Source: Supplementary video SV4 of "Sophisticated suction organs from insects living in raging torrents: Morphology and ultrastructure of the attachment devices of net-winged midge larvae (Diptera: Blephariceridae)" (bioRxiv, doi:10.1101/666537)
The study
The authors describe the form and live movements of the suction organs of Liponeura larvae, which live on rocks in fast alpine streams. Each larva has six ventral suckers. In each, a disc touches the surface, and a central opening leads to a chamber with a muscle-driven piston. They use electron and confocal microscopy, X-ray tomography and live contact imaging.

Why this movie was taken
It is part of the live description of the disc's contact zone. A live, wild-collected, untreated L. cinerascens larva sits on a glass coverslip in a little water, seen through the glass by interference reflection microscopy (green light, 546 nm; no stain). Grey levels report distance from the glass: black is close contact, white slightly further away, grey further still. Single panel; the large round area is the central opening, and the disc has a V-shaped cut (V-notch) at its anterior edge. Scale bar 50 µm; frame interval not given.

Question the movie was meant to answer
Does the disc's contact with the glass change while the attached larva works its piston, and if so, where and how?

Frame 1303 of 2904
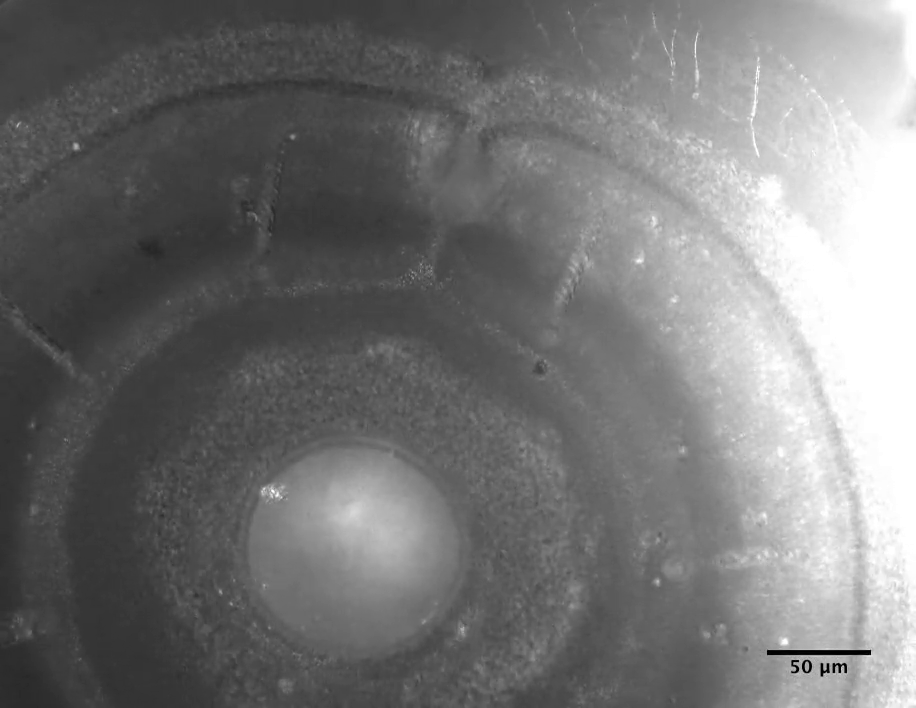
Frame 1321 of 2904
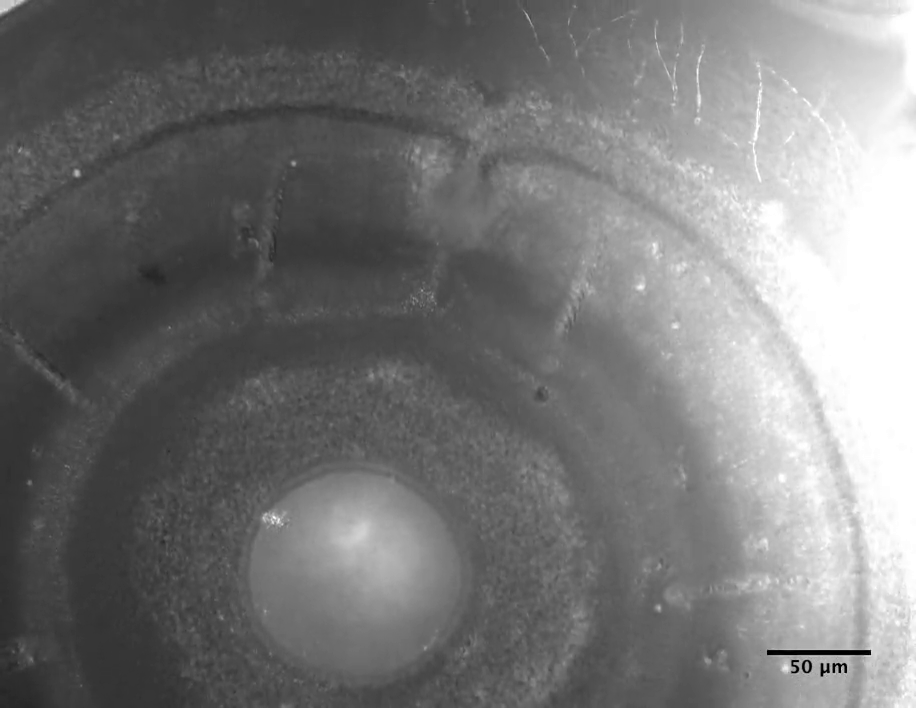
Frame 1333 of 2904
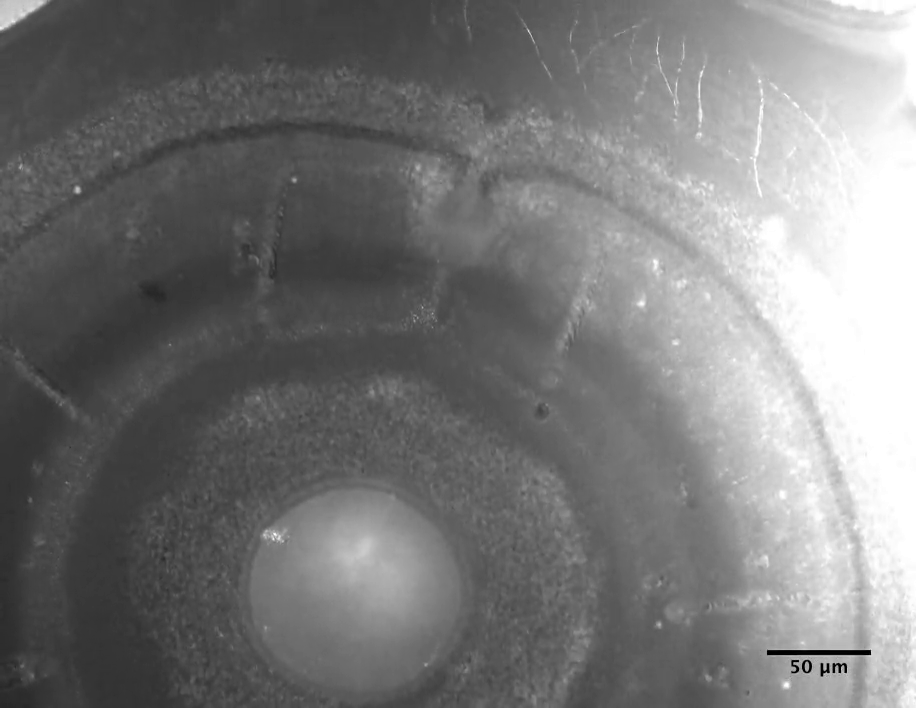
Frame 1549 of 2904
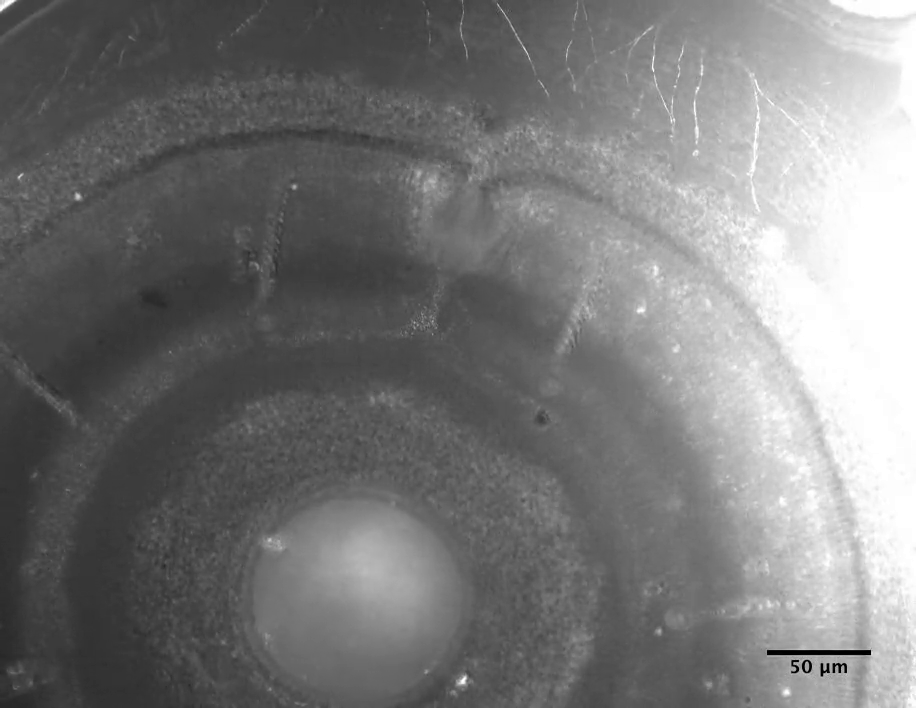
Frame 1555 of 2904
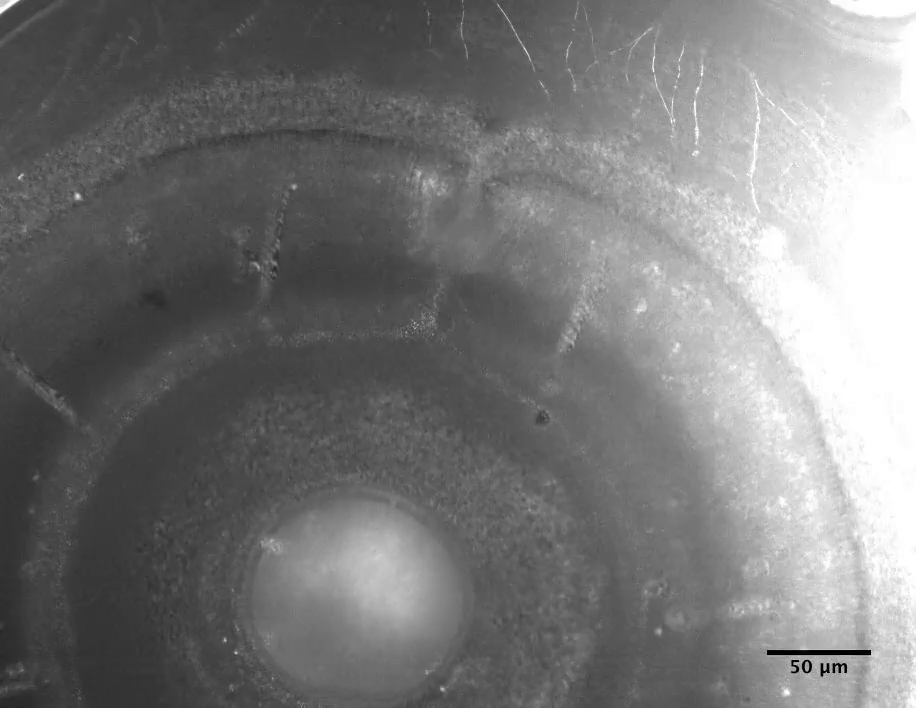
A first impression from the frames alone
Inner contact ring widens and narrows reversibly with the structure in the opening, probably the piston. Frames: the ring is dense, wide and crisp-bordered when the opening is diffuse or even (1408-1491, 1988, 2485-2733). It is narrow and low in contrast when the textured patch shows (1243, 1657-1822, 2131-2319, 2899). The border shifts by about 5-15 µm and the pattern repeats several times in one attached sucker. Inference: suction strength sets how many spine tips reach the glass, so contact is adjusted during attachment and is not simply on or off.

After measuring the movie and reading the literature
Sucker's inner contact ring grows and shrinks reversibly
In one attached midge-larva sucker, the patch touching the glass around the central hole widened by roughly 8-15 µm in radius and shrank again in five phases; the authors had already reported this widening as an effect of raising the piston.

Two limits come first. Piston height, pressure and body load were not recorded, so the cause of the change cannot be tested in this movie, and there is no independent second sucker: SV6, which looks like a repeat, is a crop of the same recording.

The sucker of a net-winged midge larva seals at its rim and is evacuated by a piston above the central opening. The first reader saw the speckled zone around the opening widen and narrow while the animal stayed attached. That is real. In 581 decoded frames the ring's outer edge sits at 100-103 µm from the centre in narrow phases and 110-115 µm in wide ones, with five wide phases in one sucker. In the reader's range all five sectors widen in all three wide phases. Ring width runs opposite to the texture in the opening (rho -0.60 overall, shift p 0.002), and this holds when the sharpness of a particle on the glass is held constant (-0.59), so focus is not the explanation.

The pairing is not strict. At the start the ring is narrow although the opening is smooth, and once the opening smooths further with no widening. The order of events is also mixed: the opening changes first in five of five widenings, but the ring changes first in three of four clean retractions and together with it in the fourth. A raised piston drawing the central disc onto the glass remains the best explanation, because the authors describe it for this video, but opening texture is a poor stand-in for piston height, and pull from the body is not excluded. The reader's "spine tips" needs correcting: the ring lies in the zone of short central microtrichia, with the long spines further out.

The finding is in the source paper. Its text says a larger area of the central microtrichia zone comes into contact when the piston is retracted, citing this video, and the video description repeats it. A later eLife paper reports it in Hapalothrix. Only the numbers, the time course and the focus control are added here.

One side observation: relative to a particle that moves with the stage, the attached disc slips by about 17, 4 and 17 µm in three episodes, and by at most 0.7 µm in each of five wide plateaus. The idea that a wide ring prevents slipping did not pass a shift test (p 0.19 and 0.30), and the first slip occurred with the ring disrupted rather than narrow. It is a lead for a recording with several suckers and a marked coverslip, and nothing more.

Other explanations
1. Focus or illumination alone. Against: partial correlations and steady edge through contrast jumps. 5 %.
2. Body, cuff or fold muscles press or tilt the disc, with or without the piston. For: the body does shift the disc in 3 large slips, and the ring leads the opening in 3 of 4 retractions. Against: widening in 15 of 15 sector tests, and no more than 0.7 µm net slip in 5 of 5 wide plateaus. Body load was not measured, so this is not excluded. 15 % as sole cause.
3. Slow leak or refilling of water at fixed piston. For: ring retraction starts first in 3 of 4. Against: the opening changes too in all 4. 5 %.
4. A moving interference band rather than tip contact. This would still report a change of gap, and cannot be excluded at this magnification.

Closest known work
Nearest: the source preprint 10.1101/666537, opened: same movie, same change, same cause. Left as new: only numbers, time course and focus control.
PMC8565926 (eLife 2021, Hapalothrix lugubris), opened: "When the piston was raised away from the surface, the greater portion of the suction disc came into close contact as a result of the reduced hydrostatic pressure". Same relation, another genus; no edge trace in the passages read.
PMC7286893 (Sci Rep 2020, Blepharicera), opened in passages: structure, centrifuge tests, ink footprint; no live contact front there.
Abstracts only, not opened: PMC8942358 (artificial microcups with pressure sensor), PMC11091155 and PMC11940009 (sliding suction robots).

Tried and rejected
Circle fit to the opening: radius unstable; a tracked ray was used instead. First particle track jittered, first multi-feature run returned nothing; a check replaced both. Ring contrast rejected because it jumps without the edge. SV6 as a repeat: rejected, it is a crop. Valve flutter as a second readout: nothing found, no positive control. Mid-disc line losing contrast as the ring widens: rho -0.82 in the SV6 crop but only -0.41 from frame 1243 and -0.21 overall in the main movie; not claimed. Slip gated by ring state: not significant. The two disc landmarks disagree by up to about 2 µm, so some disc rotation or stretch is present.

